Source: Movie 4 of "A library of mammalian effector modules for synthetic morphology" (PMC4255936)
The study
The authors build a set of tetracycline-inducible genes, each meant to control one cell behaviour (proliferation, elective death, adhesion, fusion or locomotion), and test them in T-REx-293 cells, a human embryonic kidney (HEK) line that stably expresses the tetracycline repressor.

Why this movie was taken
It is a control without tetracycline in the scratch closing assay. The cells are clone THLOII-15, stably carrying mouse Crk-II with an IRES-mCherry reporter under a tetracycline-inducible promoter; here the gene is not induced. At about 90% confluence a strip of cells was scratched away, leaving a bare zone with cells on both sides. Single grey-scale panel, apparently transmitted light; no fluorescence channel is evident. 20x objective, 37°C, 5% CO2. One image every 10 min for 12 h (72 frames). The field is stated to be 1 mm across; there is no printed clock or scale bar. The dark corner and blurred dark spots are not explained in the paper.

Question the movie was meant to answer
How do cells carrying the uninduced construct behave beside a scratch over 12 h?

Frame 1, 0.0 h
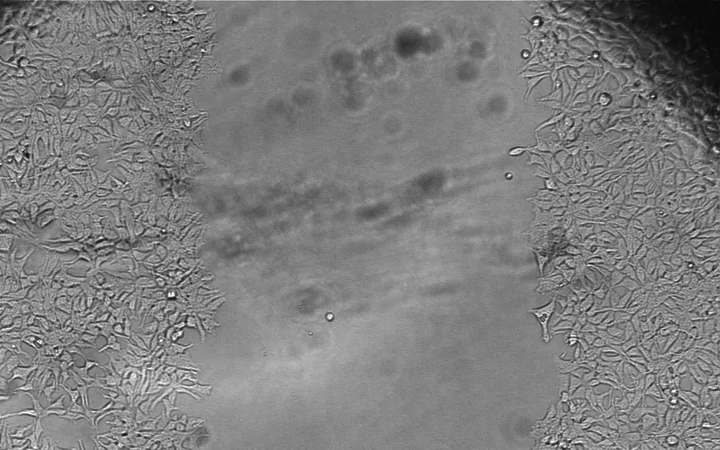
Two sheets of T-REx-293 cells face each other across a bare strip roughly 0.45 mm wide, taking the field as 1 mm. HEK-derived cells adhere to their neighbours rather loosely. When a scratch removes those neighbours, edge cells can extend actin-driven protrusions, grip the substrate through integrin adhesions and move outward, while spreading and division behind them add to the advance.

Crk-II is an adaptor in this machinery. In other cells it links phosphorylated p130Cas and paxillin to DOCK180, which activates Rac and so drives lamellipodia. Here the Tet repressor should hold the Crk-II transgene off, leaving endogenous Crk and any promoter leak. The movie therefore measures baseline motility, against which induced cells can be judged.

At this moment the cells are attached, and the margins probably still largely follow the cut. Spindle-shaped and polygonal cells pack both sheets, with small cell-free pockets on one side that fit incomplete confluence. Both edges are ragged, and a few cells on the other side already reach pointed processes into the gap; these could be early protrusions or cells left stretched by the scratch. Scattered round, refractile cells may be mitotic, dying or poorly attached; one frame cannot distinguish these. The blurred dark patches in the gap are out of focus and should not be read as migrating cells.

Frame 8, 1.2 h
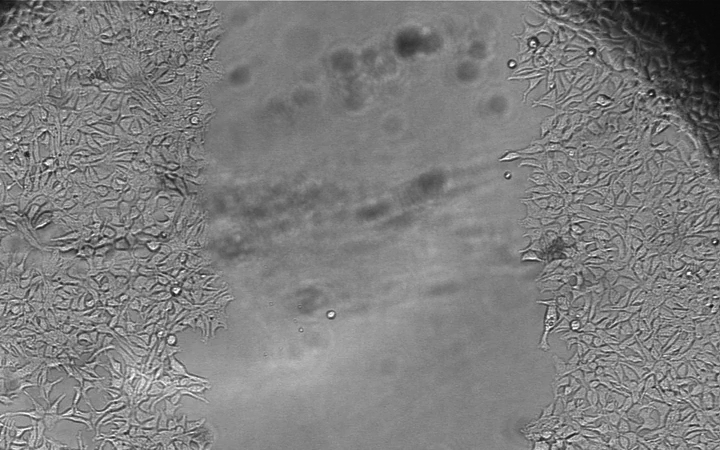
Both sheets are already moving into the gap without Crk-II induction, each margin gaining about 6 µm on average and 10-15 µm only at its most active stretches. This suggests that endogenous Crk and the rest of the motility machinery are enough for baseline advance, though promoter leak cannot be excluded. The advance is uneven. The foremost cell on one side pushes its tip about 14 µm outward, changing from a drop-shaped body to a pointed spindle while still tethered by a thin process to the cells behind. That favours active protrusion over passive stretching, at least for this cell. Nearby, a cell by the dark cluster swings from lying along the margin to pointing into the gap, whereas another lower down narrows along the edge and gains little ground. Contact with free substrate therefore does not orient every edge cell equally.

In the sheet behind that margin, a few cells become bright and rounded, sometimes as close pairs, then flatten within tens of minutes. Some are probably dividing, but too few to explain the advance.

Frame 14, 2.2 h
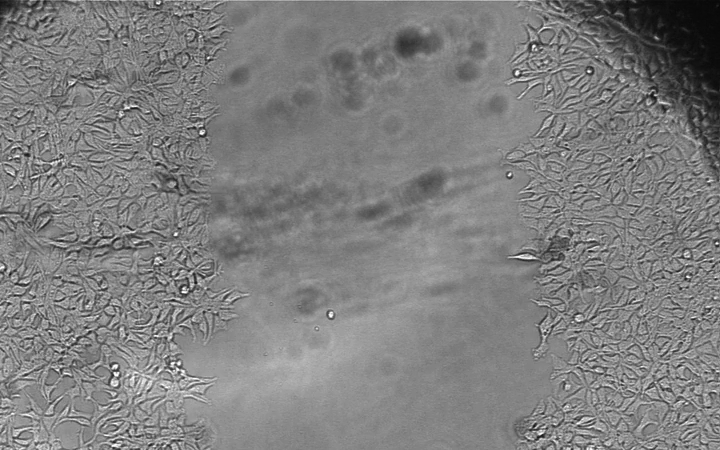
Both sheets keep advancing without induced Crk-II, but the lead passes between cells. The former front-runner stalls: its tip stays almost in place while its bright, tapered body flattens into a broader, fainter shape and cells behind and beside it close up. It has probably gained adhesion area and lost polarised thrust, though what stopped it is unknown.

By contrast, the cell at the dark cluster draws out into a thin spindle and reaches about 18 µm further into the gap, still attached at its rear. Across the gap, a group of splayed edge cells pushes out roughly 25 µm, while much of each margin gains about 10 µm or less. Leadership therefore looks local and transient, as expected if each cell's Rac-driven protrusion fluctuates and neighbours hold it back.

New bright, rounded cells, some touching, appear in the looser sheet; division and weakened attachment both remain possible. Round cells lying in the gap neither spread nor migrate.

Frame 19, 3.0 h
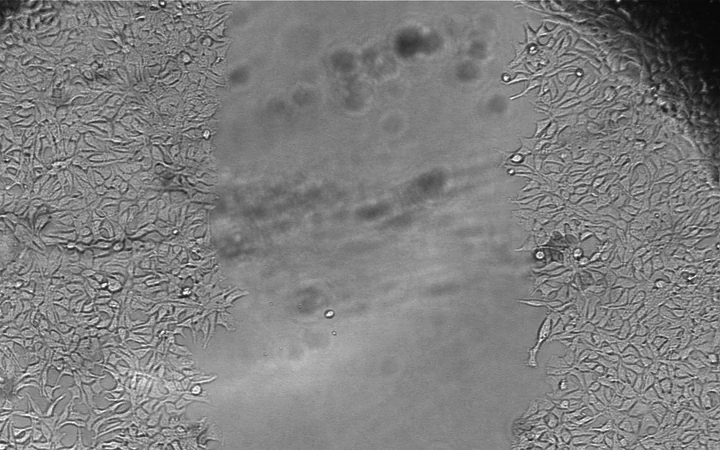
A lead cell can give up its ground abruptly: the spindle at the dark cluster loses its front hold, and within one 10-min interval its tip draws back about 40 µm and the cell becomes a bright ball against the cluster. Two processes could do this. Front adhesions may have failed under tension from the rear tether; in HeLa cells, partial loss of adhesion is enough to trigger actomyosin-driven rounding outside mitosis [PMC10165398]. Or the cell may have rounded to divide. It stays round for about 40 min without dividing visibly, which does not yet separate the two.

The sheet behind is probably also under local tension. Cells just behind the cluster round up and a hole opens among them, still present at 3.0 h; nearer the margin, another hole opens and closes within about half an hour. Loose HEK junctions probably give way, and neighbours then respread.

Meanwhile one edge cell rounds up, another pushes a pointed process about 20 µm into the gap, and a third, below it, lengthens along the margin. Despite the retraction, each sheet still gains 4-5 µm over these 50 min, close to its earlier pace, so the loss of one leader does not stop the front.

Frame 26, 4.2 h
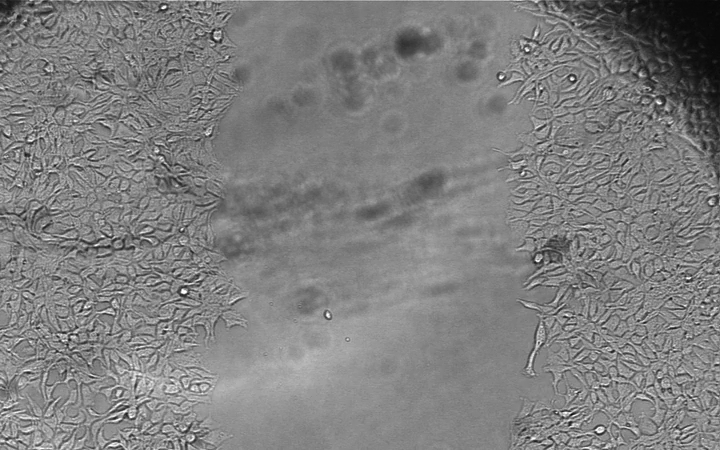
Edge cells divide while facing free substrate. The cell that rounded up at the margin by 3.0 h becomes a touching pair by 3.2 h; the two separate by 3.4 h and have largely flattened by 3.7 h. A cell deeper in the same sheet follows nearly the same course, so at least some of the rounded cells seen earlier were mitotic. Mitotic cells withdraw most of their adhesions, and daughters probably respread as integrin contacts and Rac-driven protrusion recover. Thin processes then project into the gap beside the edge daughters, but which cells own them is unclear.

A cell also dies. Behind the margin below the elongated edge cell, a small refractile cell breaks into a cluster of bright beads at about 3.2 h; the beads scatter within half an hour and no cell respreads from them. This looks like apoptosis.

The ball at the dark cluster is still single and round at 4.2 h, nearly two hours after it formed. That is long beside the dividing neighbours, so failed attachment and a slow mitosis both remain possible. The hole behind the cluster closes over roughly an hour as its neighbours respread.

The elongated edge cell gains about 10 µm, mostly along the margin. Each front advances about 5-8 µm without induced Crk-II.

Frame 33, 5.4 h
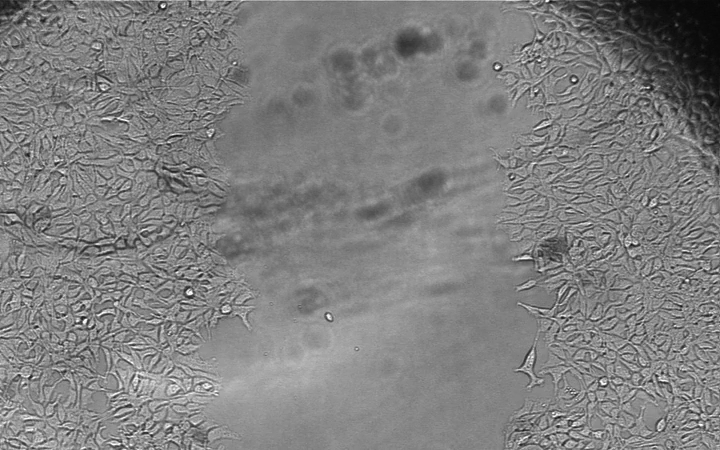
The ball at the dark cluster probably divides, about two hours after it rounded. It becomes two bright touching bodies at 4.4 h, and both flatten by 4.7 h, the course followed by the edge cell that divided earlier. This favours a slow mitosis over simple failed attachment for the 2.4 h rounding, although a lobed respreading cell is not excluded and the cluster hides part of it. The flattened material facing the gap then forms a triangular cell by 4.9 h, and its pointed process reaches about 25 µm beyond the ball's former edge by 5.4 h; a second, rounder body stays behind it against the cluster. The new leader is thus probably a daughter, with integrin contacts and Rac-driven protrusion restored on leaving mitosis.

Below it, the elongated edge cell draws its body away from the neighbours above, leaving a thin thread, and broadens into a forked foot reaching about 15 µm further out. It has probably shifted traction to this end.

Both margins otherwise gain about 5-7 µm on average. Inside the sheet near the cluster, rounded cells give way to touching pairs, consistent with further division. Uninduced cells can protrude, divide at the edge and re-polarise, but the sheets still advance slowly.

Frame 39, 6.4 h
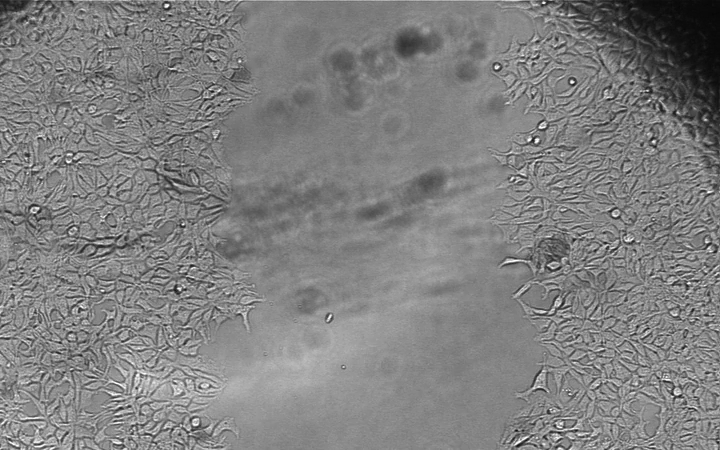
Protrusion at the dark cluster now yields real displacement. The lead cell there, probably a daughter of the 4.4 h division, gains another 20 µm or so, its process ending in a broader foot while its rear stays anchored; the adhesions formed since it respread seem to be holding. The forked cell below loses the thread to its neighbours above, and its body moves about 30 µm along the margin with little outward gain. Its rear probably detached there, supporting the earlier inference that traction had shifted to the foot: it migrates, but not into the gap. Between them, processes from two edge cells meet and enclose a bare pocket, so the front can advance by bridging.

Rounding competes with this. Two cells at the margin above the cluster retract from spindle or spread shapes to bright balls by 6.3 h, and one appears paired by 6.4 h. Division is likely, though fragmentation is not excluded until daughters respread.

Both fronts otherwise gain roughly 10-15 µm in places and 4-5 µm on average, with Crk-II uninduced.

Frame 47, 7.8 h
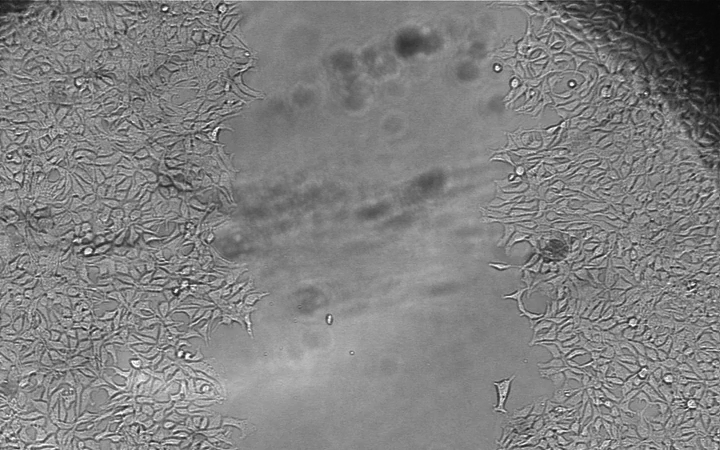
One cell now moves well ahead of its sheet, a first here without induced Crk-II. The forked cell travels about 50 µm outward over the interval. At 7.6 h a fine thread still joins its rear to the margin; by 7.8 h no continuous thread is visible, but its rear has swung toward a different part of the edge and a small bead lies in line with it, so complete release is not shown. It meanwhile turns parallel to the front and slows. Its foot probably supplied enough traction to outpull weak HEK junctions, and the turn may reflect a change in where its rear is held. The earlier migration along the margin has thus become movement into the gap.

The lead cell at the cluster gains only about 15 µm, with its body now ahead of a long, thin rear tether that could still pull it back.

Above the cluster, the paired cell flattens within about 30 minutes, supporting division. Neighbouring processes enclose a bare pocket there that fills by 7.6-7.8 h, so bridging can add covered area. The other ball stays round past 7.3 h, appears double at 7.6 h and then elongates, probably a later division. Elsewhere the margins gain roughly 5-7 µm on average.

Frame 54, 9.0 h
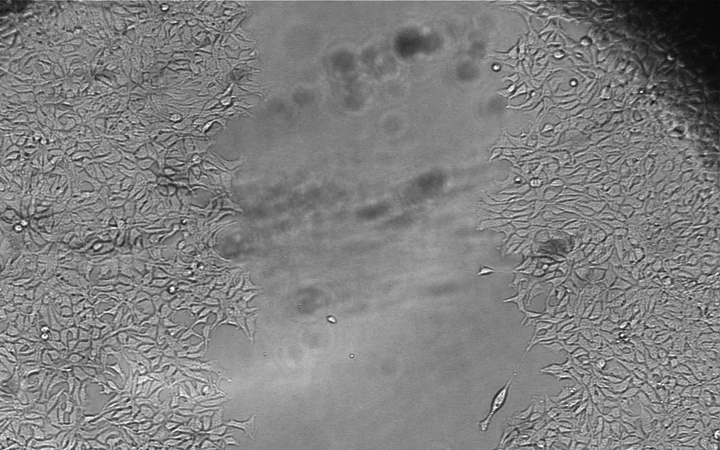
The advanced cell is held at both ends, then regains a single axis without Crk-II induction. By 8.1 h a fine beaded thread joins its rear to a process of a margin cell, and its foot touches a lower part of the same edge, so it spans a bay of bare substrate rather than lying free. It stays forked and barely moves until about 8.6 h. By 8.8 h the foot has let go of the edge and the cell has narrowed into a spindle, its foot some 35 µm further along the front, with the rear thread still visible at 9.0 h. Losing one of two opposing holds probably let Rac-driven protrusion concentrate at one end.

The lead cell at the cluster gains about 15 µm while its body shortens to a compact teardrop on a fine tether, as if pulled between front traction and rear adhesion. The bay between it and the cluster fills considerably by 8.5 h as neighbours spread.

Behind the margin above, bright cells double at 7.9, 8.6 and 9.0 h. The first two flatten within 10-20 min, which supports division; the last is unresolved. Both margins otherwise gain only about 4 µm.

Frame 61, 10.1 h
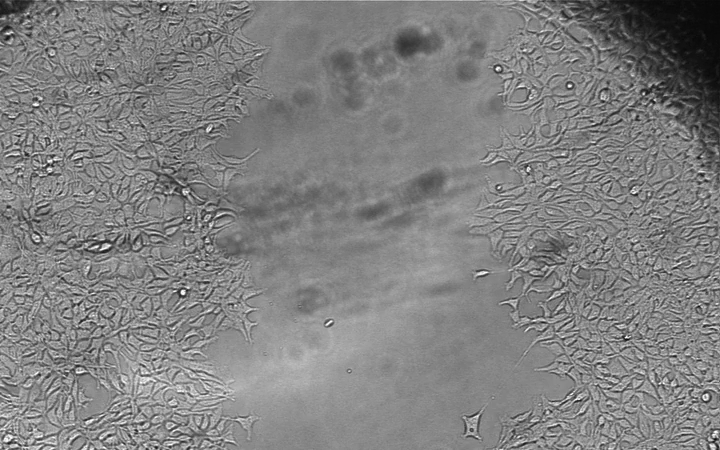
The advanced cell moves far enough ahead that its link to the sheet can no longer be followed, still without Crk-II induction, and its single axis does not survive. It stays a tethered spindle until about 9.5 h. Its body then moves roughly 50 µm toward and past its former foot, shortening and spreading into a four-cornered shape by 10.1 h. A short process still points back at a margin cell whose own process has lengthened about 20 µm along the line of the thread. Between them the thread is now too faint to trace, so it has either broken or thinned. Reduced rear tension probably let contraction bring the body forward and removed the pull that kept Rac activity at one end.

The lead cell at the cluster, still tethered, gains only about 10 µm. Across the gap, an edge cell extends a process roughly 25 µm.

The pair unresolved at 9.0 h flattens by 9.3 h, favouring division. Near the cluster, one ball becomes two separating cells by 9.8-10.0 h, probably another division. Above, a margin cell rounds by 9.3 h, appears as two bodies at 9.6 h and flattens by 10.0 h, likewise a probable division, beside a bare pocket that remains. Most of the gap stays open.

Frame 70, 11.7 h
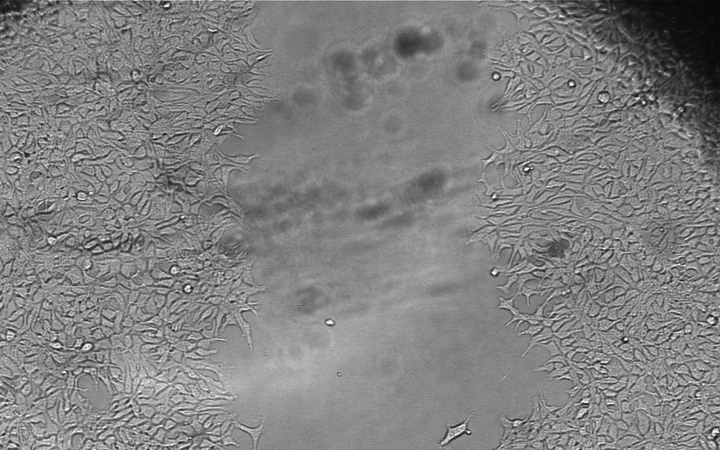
The lead cell at the cluster loses ground abruptly, still without Crk-II induction. By 10.5 h it has stretched into a thin spindle, and it stays tethered and nearly stationary through 11.5 h. By 11.7 h it is a bright ball just off the margin, its tip having retracted about 25 µm within roughly 10 minutes. Front adhesions probably failed under rear tension, although mitotic rounding cannot be excluded this late.

The advanced cell does the reverse. It becomes triangular, lingers until about 10.8 h, then lengthens and moves some 20 µm further into the gap, trailing a thin process toward its sheet. By 11.5 h a faint straight thread with a short thickening again runs from that process toward the same margin cell. The link had therefore probably thinned rather than broken, and the cell has rebuilt its front-rear polarity at the end of a long tether.

The pocket at the margin above the cluster largely fills as neighbours spread. Several round cells there stay round throughout, making mitosis unlikely for them. Each front gains about 6 µm over the interval, its usual slow pace, and a gap averaging about 0.33 mm remains: uninduced cells move and divide, but do not close it.

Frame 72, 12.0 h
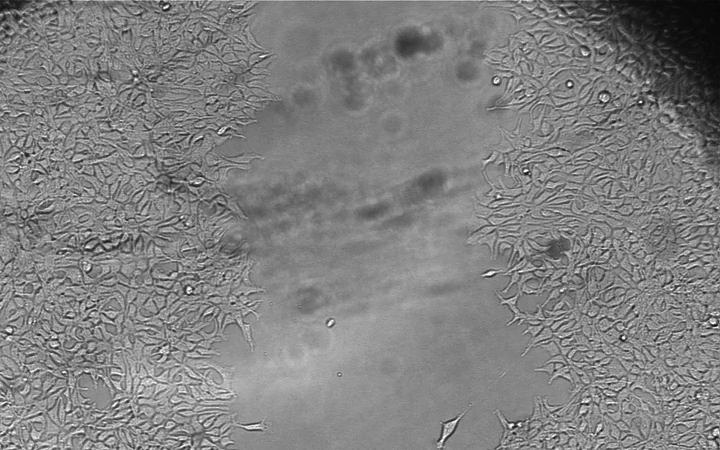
The lead cell at the cluster recovers almost at once, still without induced Crk-II. The ball seen at 11.7 h is a bright, pointed spindle by 11.8 h and reaches about 13 µm beyond the ball's edge by 12.0 h, still trailing a thin tether. No second cell appears, so the mitotic rounding left open at 11.7 h is unlikely. This differs from the earlier rounding at the cluster, which lasted about two hours and gave two bodies; here the cell probably slipped back and regrew from adhesions that were only partly lost.

The advanced cell withdraws a side process and narrows to a spindle but gains little ground, so polarity and displacement need not change together. The fine thread behind it still points along a line to the margin cell. Beside it, a cell at the edge of the sheet rounds and appears as two bright bodies at 12.0 h, probably dividing. Across the gap, a forked edge cell loses one arm and swings to point into the bare zone.

Several bright, rounded cells in that sheet flatten, but whether they divided is unresolved. After 12 h, about 0.33 mm remains open: baseline advance is steady but slow, and protrusion is often offset by retraction.

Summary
Edge cells of this T-REx-293 clone push protrusions onto bare substrate and pull against neighbours they hold only loosely. Endogenous Crk, p130Cas, DOCK180 and Rac probably drive this, since phosphorylated p130Cas recruits Crk and DOCK180 to activate Rac in other cells [PMC2553404], but no molecule is seen here. The gap narrows from about 0.44 mm at 0 h to 0.41 mm at 3.0 h, 0.37 mm at 6.4 h, 0.35 mm at 9.0 h and 0.33 mm at 12.0 h. Each margin thus gains some 50-60 µm on average, at a nearly constant pace, about a quarter of the gap in all.

Locally, advance is uneven because leaders change. The cell at the dark cluster rounds by 2.4 h and probably divides at 4.4 h; the likely daughter facing the gap leads from 4.9 h, retracts at 11.7 h without dividing and re-extends by 12.0 h. Another cell migrates along the margin, then far into the gap, trailing a fine thread. Some rounded cells divide and respread, others stay round, and at least one breaks up and dies at 3.2 h. Pockets within the sheets partly fill, so spreading and division also add cover.

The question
Beside the scratch, uninduced cells protrude, retract, divide and move forward slowly, at about 4-5 µm/h per margin, mostly as connected sheets. They do not close the wound: the 0.0, 6.4 and 12.0 h frames show it narrowing but mostly open. One cell moves well ahead of its sheet, but a thread toward the margin is still visible at 12.0 h, so full separation is not shown.

For this clone and field, the movie answers the descriptive question clearly. The paper's companion movies, measured the same way, place it: over 12 h the gap closes by about 0.11 mm here, 0.18 mm in wild-type cells without or with tetracycline, and 0.36 mm in this clone with tetracycline. Tetracycline alone therefore does not speed closure in wild-type cells, and induction of the clone coincides with about three times the closure seen here. With one field per condition and different starting widths, the comparison is suggestive. It cannot show that Crk-II was fully off here, explain why this clone lags its parent, or separate migration from division.

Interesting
1. The most advanced cell moves about 140 µm between 6.4 and 12.0 h, several times the margin's rate, though a fine thread still holds or trails it. Cell-cell attachment, more than motor capacity, may limit the sheet. Confidence is low to moderate, from one cell. Track sparse and edge cells, and weaken or strengthen cadherin adhesion.

2. Two abrupt roundings at the cluster look alike at onset but end differently: one lasts about two hours and ends in two bodies, the other reverses within about 10 min as one cell. The first was probably a slow mitosis, the second a slip of front adhesions under rear tension. The shape changes are clear; the causes are uncertain. Image paxillin and a nuclear marker, and sever the tether by laser.

3. The stretch of margin behind the advanced cell stays near its original position while neighbouring stretches advance 40-80 µm. It may lack a leader, the substrate there may be damaged, or the cell that died just behind it at 3.2 h may have left it short of cells. Confidence in the lag is fairly high, in any cause low. Remove single edge cells by laser on uniformly coated substrate, and stain the matrix afterwards.

